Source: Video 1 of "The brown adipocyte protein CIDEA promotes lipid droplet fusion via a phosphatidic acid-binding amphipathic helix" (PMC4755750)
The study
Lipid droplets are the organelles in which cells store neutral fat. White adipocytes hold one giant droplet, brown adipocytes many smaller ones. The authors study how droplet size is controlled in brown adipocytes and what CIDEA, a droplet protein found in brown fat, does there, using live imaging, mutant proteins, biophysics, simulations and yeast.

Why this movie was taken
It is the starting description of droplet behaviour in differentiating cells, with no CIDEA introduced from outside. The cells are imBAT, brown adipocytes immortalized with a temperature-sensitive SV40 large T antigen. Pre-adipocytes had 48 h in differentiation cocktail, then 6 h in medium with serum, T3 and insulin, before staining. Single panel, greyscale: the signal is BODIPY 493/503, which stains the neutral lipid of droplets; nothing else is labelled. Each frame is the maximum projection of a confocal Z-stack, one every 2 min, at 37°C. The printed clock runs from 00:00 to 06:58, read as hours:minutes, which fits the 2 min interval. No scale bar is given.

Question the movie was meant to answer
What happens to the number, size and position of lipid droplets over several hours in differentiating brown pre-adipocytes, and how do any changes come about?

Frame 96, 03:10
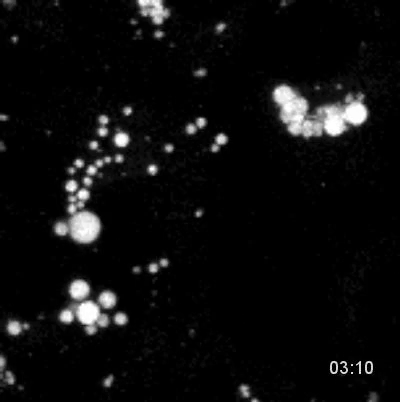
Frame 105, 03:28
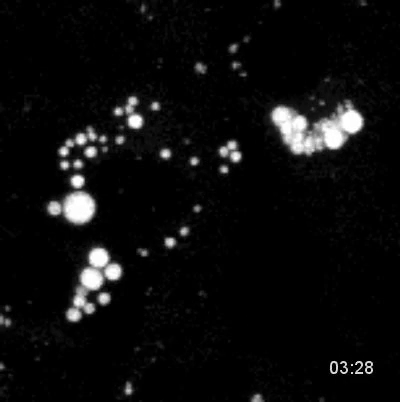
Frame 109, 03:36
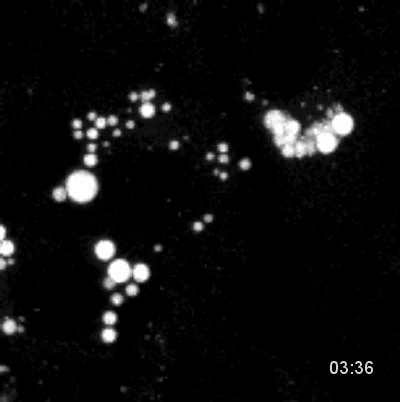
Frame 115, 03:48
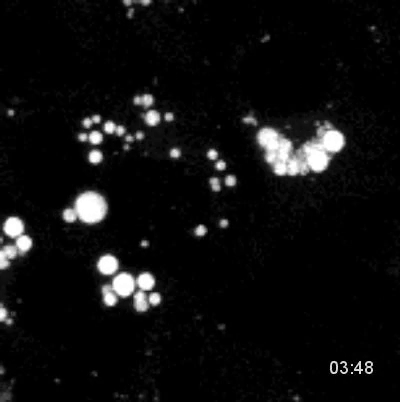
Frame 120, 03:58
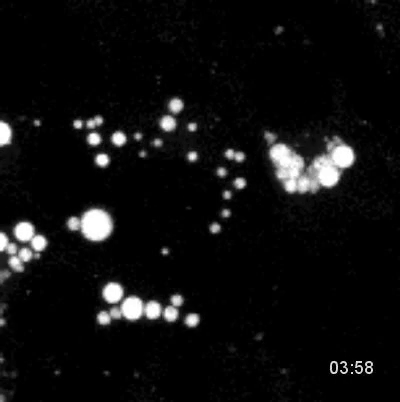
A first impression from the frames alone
The cell with the smallest droplets transfers lipid, while cells with larger droplets do not visibly do so. If transfer competence simply rose with differentiation, cells that already hold large droplets should transfer most. The opposite is seen here. The central cell starts with only small droplets and ends with three, while the crowded left-hand cell keeps small droplets wedged among large ones from about 05:22 to 06:58. Such pairs should have a large internal pressure difference. The contrast is seen. Three explanations are possible guesses: competence may be a transient early phase, larger-droplet cells may have switched it off (for example through perilipin coating or lost CIDE protein), or these droplets may be stacked in depth without touching.

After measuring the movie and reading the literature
Neighbouring fat cells differ in droplet merging
In one film of brown fat cells, droplets in one cell emptied into each other within about 10 to 25 minutes of touching, while in two of the four neighbouring cells examined small droplets lying against larger ones did not visibly shrink for 50 to 100 minutes.

What this film cannot show comes first: it is a maximum projection with only lipid stained, so true contact and CIDE protein are untested.

Brown fat cells keep many droplets, yet CIDE proteins drive small droplets to empty into larger ones. The first reader saw that only the cell with the smallest droplets seemed to do this. I examined five cells. One, the central cell, goes from 24 droplets to 4 with its summed droplet volume level, and 3 of 3 donors I followed emptied within about 10 to 26 minutes of touching, one into an almost equal partner.

Two cells with larger droplets behave differently. In the lower left cell 8 of 8 droplets persist for 92 minutes, and a small one against the largest does not shrink in 56 minutes. In the crowded left cell one small droplet keeps its brightness and its spacing from a larger neighbour in 50 of 51 frames, with a dip between them like that of central contacts.

Several measurements go the other way. In the upper cell a wedged droplet shrinks slowly. In the crowded cell one tiny spot vanishes and the steady droplet's fitted radius falls slightly. In the lower cell most droplets change partners or overlap in projection, so they may not be docked at all and my contact-minutes there are too generous. The fifth cell is unreadable. The title's rule, small-droplet cells transfer and large-droplet cells do not, is therefore not established: it rests on one transferring cell.

What remains is a difference in transfer rate between neighbours (about 0.55). Pressure alone explains it poorly, because tiny donors beside large acceptors should empty first. Depth stacking is the main rival. Loss of activity with maturity is only a guess, and PLIN1 as an off-switch sits badly with the paper's statement that PLIN1 binds CIDEC and not CIDEA.

The paper does not compare the cells in the parts I read; its figure appears to crop to the transferring one. It does contain the idea: small droplets stuck to large ones when CIDEA is impaired, docking drawn apart from transfer, docking not sufficient, and a proposed stop at the multilocular stage. Cidec work finds transfer times from minutes to hours, and FSP27 work separates clustering from enlargement. So this is an unreported small example of a known kind. Three-dimensional imaging of confirmed contacts with tagged endogenous CIDEA and CIDEC, in many cells, would decide it.

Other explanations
(1) Stacked in depth, not touching: fits the partner-changing and overlap in the lower cell and the defocused droplets; fits less well a spacing steady to about 1 px over 100 min in the crowded cell. About 0.3, possibly true for most lower-cell contacts.
(2) Size or pressure alone: the lower droplets are larger, and Fig 1D shows one pair taking 5 h 36 min. Against: the central 7.8 into 8.4 event, and tiny crowded-cell donors should empty fastest. About 0.1 as the whole story.
(3) Lipid synthesis refilling donors: not excluded, about 0.1.
(4) Selection: the authors framed and plotted the transferring cell, so any link to starting size rests on 1 transferring cell. This defeats the title's rule but not the contrast.
(5) Bleaching or mistracking: unlikely; summed r^3 in the central cell is level and the pair was re-tracked in nearly every frame.

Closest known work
Nearest: PMC4755750 (source; opened in passages and figures). Same cells; separates docking from transfer, shows small droplets stuck to large ones with impaired CIDEA, proposes a multilocular stop. Left as new: two unmodified cells in its own Video 1 with no clear transfer beside one that transfers.
PMC9989828 (opened in passages): Cidec in HeLa; transfer takes minutes (untagged) or hours (EGFP-tagged) and varies between events. Differs: overexpression, and kinetics from pairs already engaged in transfer.
PMC3237475 (opened in passages): FSP27 clustering and enlargement are separable steps; truncation constructs, not neighbouring unmodified cells.
Searches for CLSTN3B and PLIN1/FSP27 gave no primary paper with this contrast; not read, so leads only.

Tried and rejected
Automatic pair tracking in the crowded cell first lost the pair; a list at 11 time points was then checked in every frame with neighbour-anchored tracking (positions were guided by that list, so it is not fully independent). First lower-cell counts missed droplets and merged touching ones; the overlay in a check gives 8 of 8 kept. The very large droplet with a satellite (frames 60-150) was dropped: owner cell unknown, it started with a 1-2 px gap, and the satellite dims later, which could be loss or defocus. The right V cell was not countable.

